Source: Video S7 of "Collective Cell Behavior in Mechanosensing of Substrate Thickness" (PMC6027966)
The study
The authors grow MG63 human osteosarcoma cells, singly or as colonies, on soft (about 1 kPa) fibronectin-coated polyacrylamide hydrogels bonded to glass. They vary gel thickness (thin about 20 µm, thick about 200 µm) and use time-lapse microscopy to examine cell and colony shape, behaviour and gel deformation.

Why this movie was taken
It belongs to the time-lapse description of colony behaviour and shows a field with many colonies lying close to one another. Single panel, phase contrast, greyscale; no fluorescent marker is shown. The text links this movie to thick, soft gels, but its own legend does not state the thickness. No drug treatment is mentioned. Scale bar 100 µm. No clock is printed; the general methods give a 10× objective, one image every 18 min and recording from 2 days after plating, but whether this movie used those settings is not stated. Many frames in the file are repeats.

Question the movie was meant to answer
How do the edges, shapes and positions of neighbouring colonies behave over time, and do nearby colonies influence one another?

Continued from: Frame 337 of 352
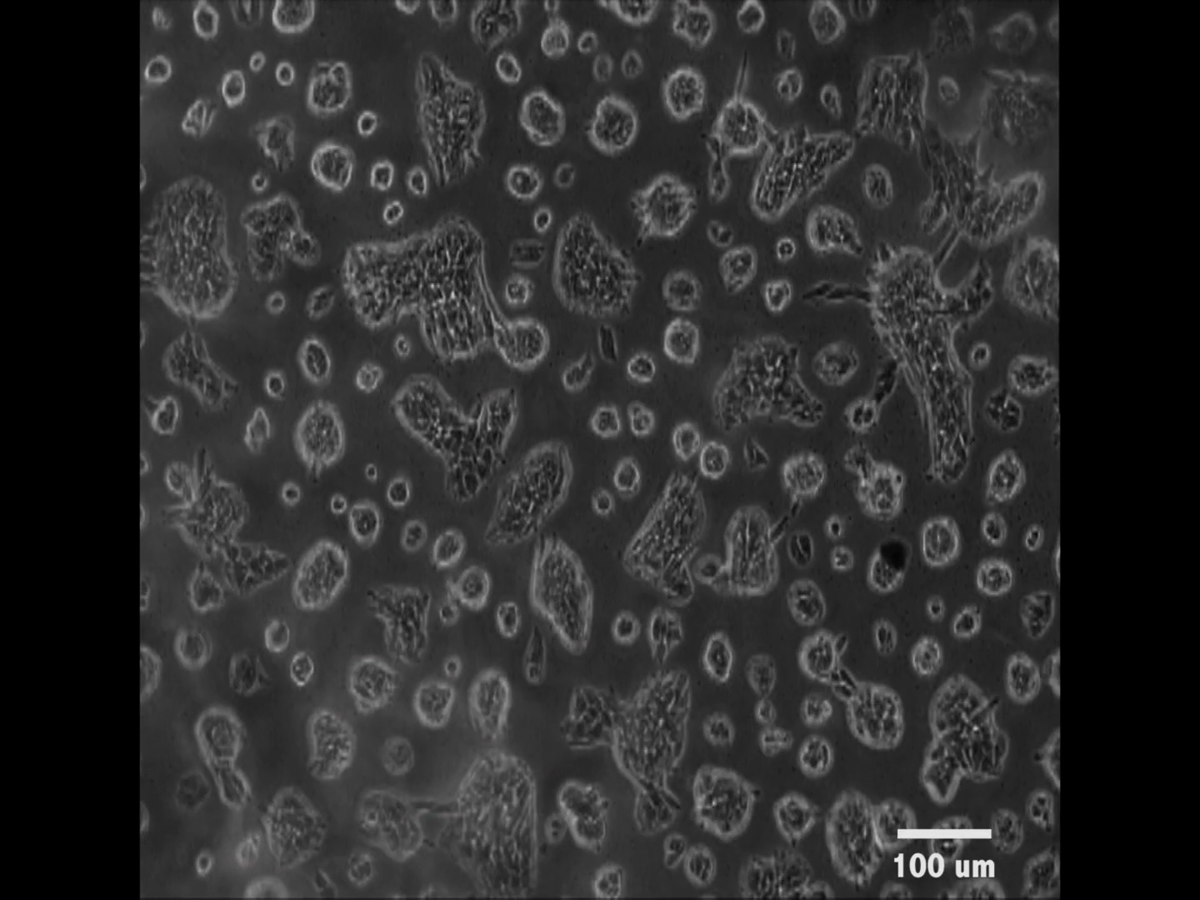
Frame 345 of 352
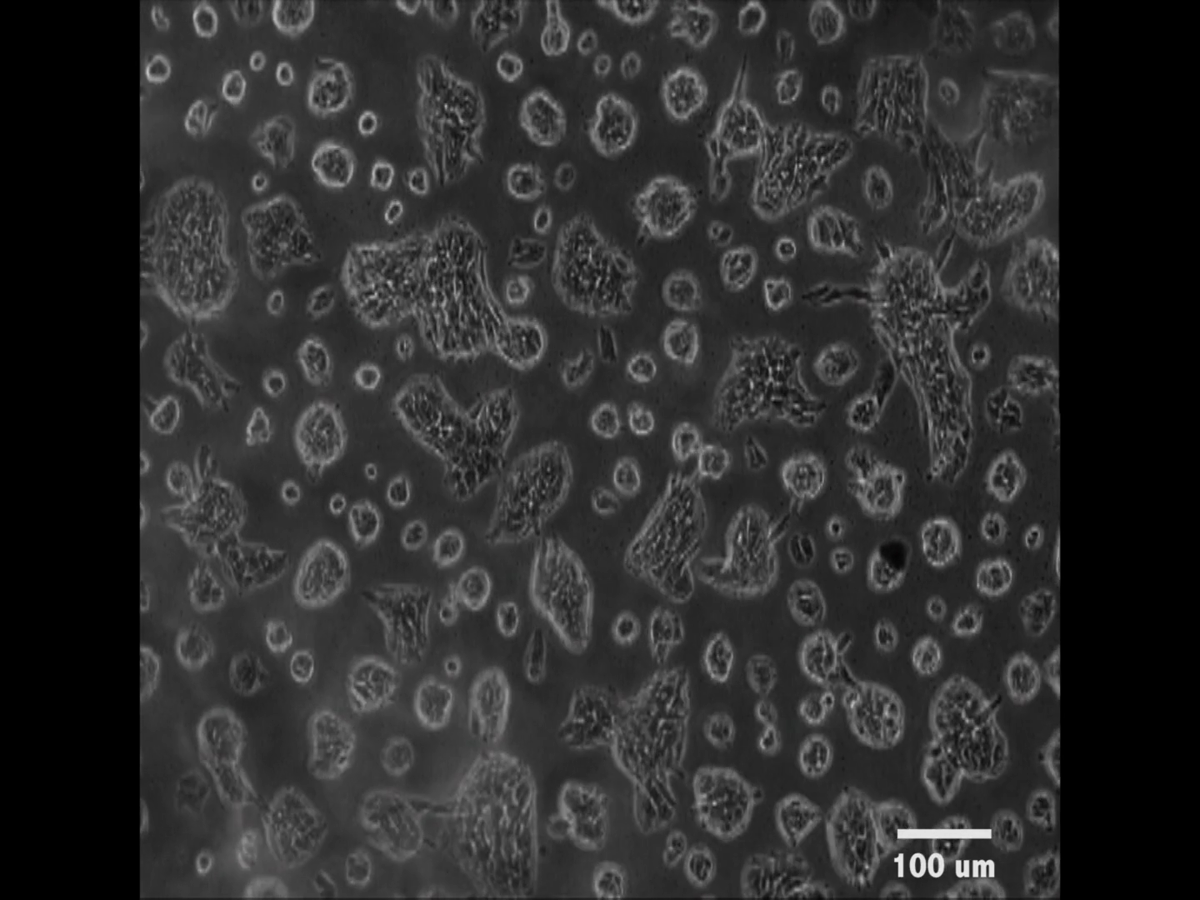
Coalescence continues over this short interval, mainly by filling contacts already made. Left of centre, the drawn-out corner that reached the round colony thickens until the large mass lies broadly against it, yet the round colony hardly moves. Near the top, right of centre, the oval colony broadens at the corner facing its round neighbour, turning a narrow link into a wide contact. Cells probably crowd into each junction and add cell–cell adhesions while grip on the gel holds the bodies in place.

Small groups rearrange sooner: the lobed cluster at left closes its clefts into one compact patch, and a colony below centre takes in the small round cell at its side, which becomes a pointed tail. At lower left, a tailed colony stretches its tip to the edge of the colony below.

Many closely spaced round colonies still keep their places, so these frames add no clear evidence for attraction through the gel beyond contact.

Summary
MG63 cells on this soft gel balance actomyosin tension and cell–cell cohesion against integrin grip on the matrix. At frame 1 most were rounded single cells, small clusters or compact colonies. By frames 49–97 touching groups had fused and rounded into smooth ovals, as expected if cohesion and tension outweighed grip. From about frame 65, protrusions and cell bridges joined colonies across short gaps. In the clearest case, the column left of centre, cells filled the bridge while the far ends stayed nearly in place (frames 97–193), and shortening came later and was modest, about a tenth. From frame 241, links formed chains, which became broad columns and arches by frame 289. By frames 337–345 the largest masses were angular, with fainter halos and protrusive edges, suggesting flatter, better-gripping cells. Separate bodies fell from about 300 to 225, while covered area changed little until about frame 241 and then rose to roughly 15% above its starting value. Division contributed: one isolated cell rounded up and split at frames 169–177, and its daughters later bridged two colonies, though the overall share of division is unknown. The file holds 44 distinct images, each shown eight times. At 18 min per image it would span about 13 h, but that interval is unconfirmed.

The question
The movie answers partly. It shows clearly that colony edges extend and retract, shapes change from round to necked to oval or angular, and positions shift little except through merging: round bodies that stayed separate moved only about 3–5 µm per stretch of the movie, with no bias toward neighbours, although a pull of a micron or so could escape notice. Neighbours usually bridge, fill and fuse once touching, though a few contacts seemed to be lost again. Influence before contact remains unproven. Protrusions often pointed at neighbours first, including the pointed corner at right that bridged by frame 289. However, some withdrew (by frame 193), and many close pairs never joined. Two facing colonies met or nearly met, parted after each had linked to another partner (frames 265–273), and came within reach again by frame 337. Crowding makes chance contact likely, and this movie reports neither gel strain nor thickness.

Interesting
1. Large masses flattened late while small colonies stayed round. In models of cohesive layers, traction overtakes contractility above a critical size (PMC8786814), and larger colonies are reported to sense deeper into a gel (PMC11444768). Deposited matrix, time or local gel differences could also explain it. In the paper's companion movies, a lone colony on a thick gel spread far less than one on a thin gel over 94 h, so crowding and merging may matter here. The pattern is fairly clear; the cause is uncertain. Grow patterned colonies of fixed size, with traction microscopy and fibronectin staining.

2. Cells in bridges and merged columns look elongated along the long axis (frames 289–345). Tension between colonies may align them, or they may align by migrating through a narrow neck. I am moderately sure of the alignment. Stain actin, cut bridges by laser and measure recoil, and inhibit myosin.

3. Early mergers rounded up, whereas several late ones kept arms and corners through frame 345. Coalescence may stall as grip rises or cells jam, but larger masses may simply need longer. I am moderately sure of the pattern, less so of a true arrest. Track colony shape for longer against size, and weaken integrin adhesion or cadherin contacts separately to see whether rounding resumes.

